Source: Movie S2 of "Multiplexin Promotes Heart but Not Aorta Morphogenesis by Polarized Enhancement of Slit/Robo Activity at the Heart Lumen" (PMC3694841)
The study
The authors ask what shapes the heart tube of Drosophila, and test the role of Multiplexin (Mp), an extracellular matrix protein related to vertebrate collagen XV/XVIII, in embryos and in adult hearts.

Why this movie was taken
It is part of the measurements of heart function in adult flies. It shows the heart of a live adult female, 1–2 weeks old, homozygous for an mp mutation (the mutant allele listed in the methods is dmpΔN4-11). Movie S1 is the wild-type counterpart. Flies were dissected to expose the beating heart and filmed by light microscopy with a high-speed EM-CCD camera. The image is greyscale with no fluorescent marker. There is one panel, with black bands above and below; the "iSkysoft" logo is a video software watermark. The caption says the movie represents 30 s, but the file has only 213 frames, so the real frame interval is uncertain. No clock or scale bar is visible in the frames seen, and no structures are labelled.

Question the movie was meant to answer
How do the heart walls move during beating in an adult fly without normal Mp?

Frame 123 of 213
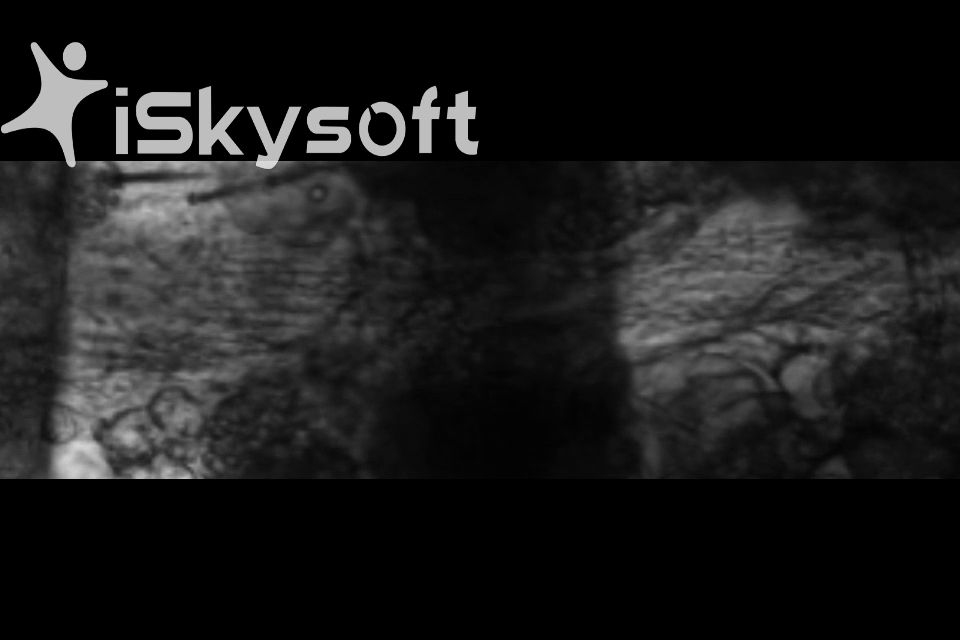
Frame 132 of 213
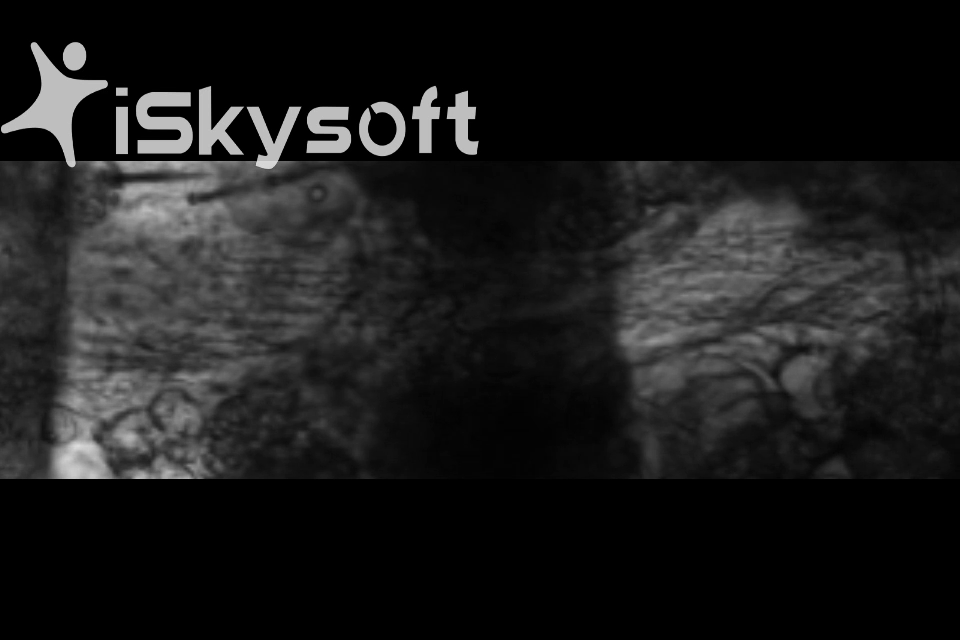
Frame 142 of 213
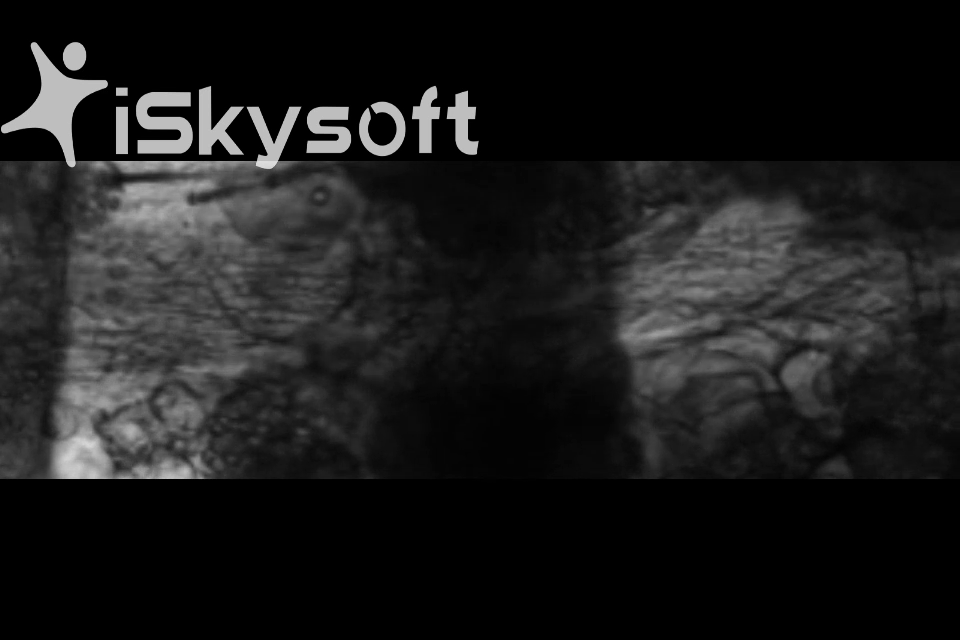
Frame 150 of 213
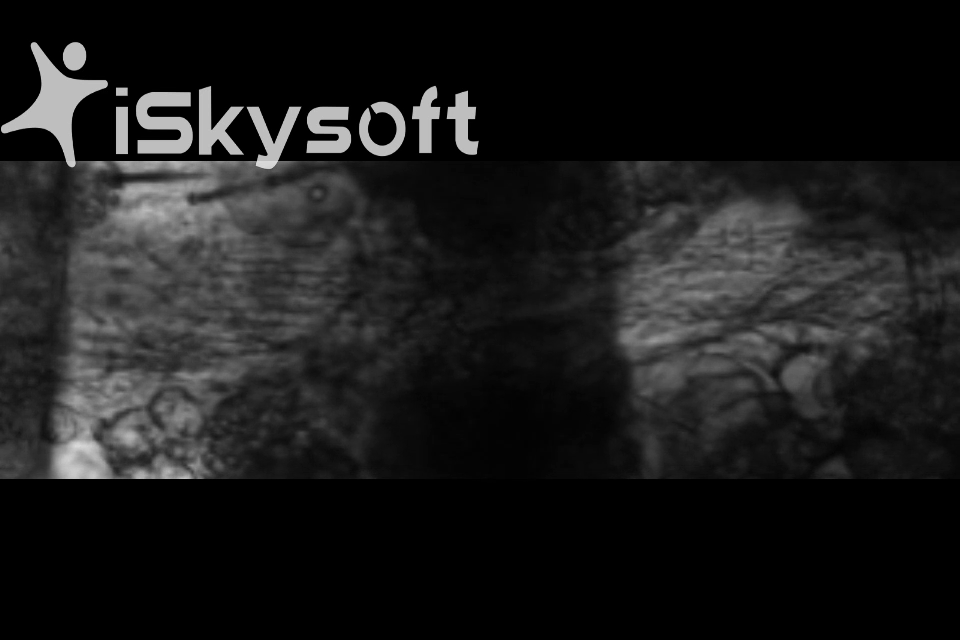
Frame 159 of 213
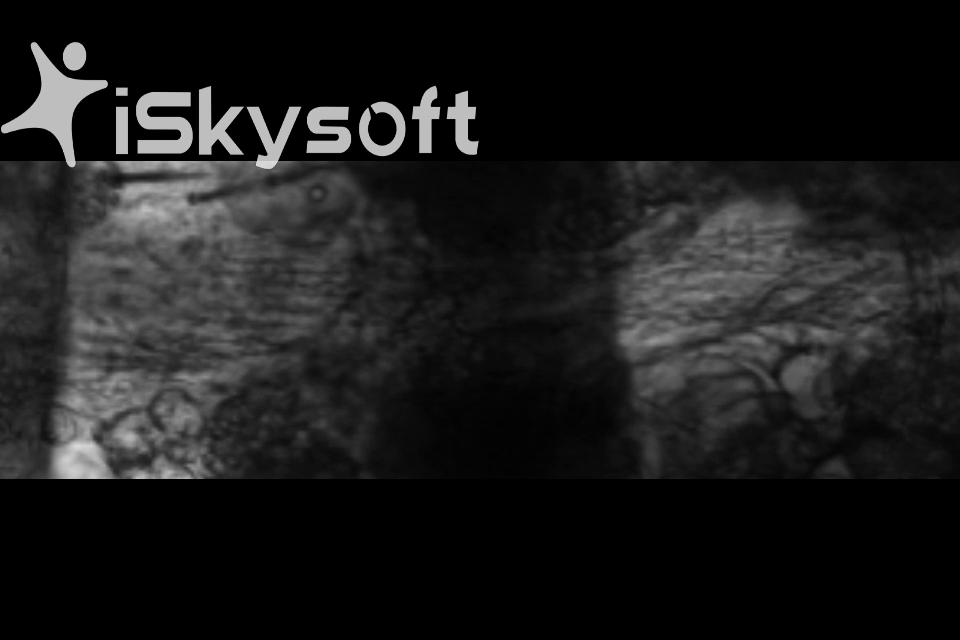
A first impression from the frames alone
Two neighbouring wall marks have opposite phase: the notch belongs to contraction, the V to early relaxation. Seen: in held contraction (frames 25, 55, 110, 164) the wall edge is a smooth arch ending in a notch, with no V beneath the arch. In early release (frames 1, 85, 140) the edge dips inward where the V will lie, with an arch between this dip and the notch. By 142, 169 and 196 the V is clear and the notch is gone. Established: fly ostia are inflow valves whose lips open inward as the heart relaxes and close during contraction. Inference: the V could be ostial lips drawn in as the lumen reopens, while the notch could be a local constriction or internal valve that works in systole. The notes treat both as possibly ostial. Their opposite phases suggest two separate structures, and perhaps inflow working at one site in the mutant. A slack-wall crease could mimic the V.

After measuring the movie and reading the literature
Fly heart wall marks are not opposite valves
In one beating mutant fly heart two small wall folds look sharpest at different moments, but in all 7 beats they are visible together for a while and a V-like line already lies under the contracted wall, so the movie does not show two valves working in opposite phase; what the folds are was not tested.

What is missing comes first: with no flow marker, cell label or focus series, and one animal per genotype, neither fold can be identified and inflow cannot be judged. One test also went against my reading: the V-like line seen in contraction does not match the later V in shape (0.45, below the chance level of 0.48).

When this mp mutant heart contracts, its nephrocyte-side wall shows a sharp notch; as it relaxes, a small V appears further along. The first reader took these as structures of opposite phase, perhaps an inflow opening and a valve. The marks are real. A notch template scores 0.99 in the other contractions and falls to chance at release; a V template goes from 0.41 to 0.94. No frames are duplicated.

Three results speak against opposite function. In 7 of 7 beats there is a frame in which notch and V are both visible, about 75 px apart, each scoring at least 0.84. They are two places, not one sliding fold, and they overlap. In 7 of 7 held contractions a V-like line already lies beneath the smooth arch, with its tip at y 283-284. And in 7 of 7 single beats the dark line can be followed from there to y 263, outward with the relaxing wall. Lips sucked inward should move the other way. The arch meanwhile fades in place. Given the shape mismatch, that this is one line throughout is inferred from continuity, and a follower can slip between lines.

The wild-type movie shows why scores alone mislead. At one upper-wall site a notch template and a V template swap completely, in 12 of 12 contractions and 13 of 13 relaxations, while the ordered frames show the notch widening into the V. Apex tracks run in opposite directions there end about 15 px apart, so that link rests mainly on the frames. A dot pattern unrelated to the V also follows nearly its phase curve.

I infer that the mutant notch is this ordinary kind of site, probably an ostial infolding or wall beside a valve, and that the V is a second fold or inner contour seen as tilt and depth change. A slack-wall crease remains possible.

The source text passages and Figures 1, 6, 7 and S1 report contraction depth and wall traces, with no adult ostial or valve timing found. The nearest opened paper, PMC11925464, has ostia admitting hemolymph and valve cells sealing in diastole, which argues against a valve closing in systole at the notch. What is left as new is a description in one animal; interest is low.

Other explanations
1. Ostial lips at the V drawn in by early-diastolic inflow (about 15%). For: V sharpest just after release; fly ostia admit hemolymph in diastole. Against: the line moves outward in 7 of 7 beats and a V-like line precedes release in 7 of 7. Untested: no flow visible.

2. A slack-wall crease at the V (about 20%). For: fades through diastole; the release V does not match the contraction line in shape. Against: continuous path within each beat.

3. Notch as an internal valve or systolic constriction (about 30% as the identity of the notch; compatible with the best explanation). For: a transverse line runs from it and becomes a long arc at release; wild type has infoldings on both walls. Against: described valve cells seal in diastole and open in systole.

4. One fold sliding along the wall: rejected, both visible together in 7 of 7 beats.

5. Duplicated frames or saturation: rejected. Frame blending by the video software in the brief overlap frames: unlikely, since overlap positions shift smoothly and lie between the end states, but not excluded.

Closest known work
Nearest: PMC11925464 (passages opened). Hemolymph enters by ostia in diastole; valve cells seal the lumen in diastole and lengthen to open it in systole. Same: beat-timed inflow and valve parts of a fly heart. Differs: mainly larval, valve cells imaged directly, valve mutants rather than mp. Left as new: only the unlabelled description of a notch and a V on one wall of one mp mutant.

PMC5044875 (passages opened): review of adult ostia and valves in A2, A3 and A4; candidate structures, no bright-field timing.

PMC10130661 (passages opened): review naming ostia as inflow valves; no timing of wall folds.

PMC10074075 (passages opened): Mp in a fly dilated-heart model; same gene and assay, heart diameters, nothing found on ostia or valves.

PMC6121077 (keyword search, no match): mosquito heart, abstract only.

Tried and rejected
One sliding fold: rejected by overlap in 7 of 7 beats. Template scores as proof that the V is absent in contraction: rejected, since a control dot pattern drops too and a single wild-type site shows full reversal. Box-template repeat of the contraction line: downgraded, surroundings repeat even better. Forward notch track: discarded. V-filter: weak. Contraction-to-release shape match: failed, reported. Times in seconds not given, frame interval uncertain.

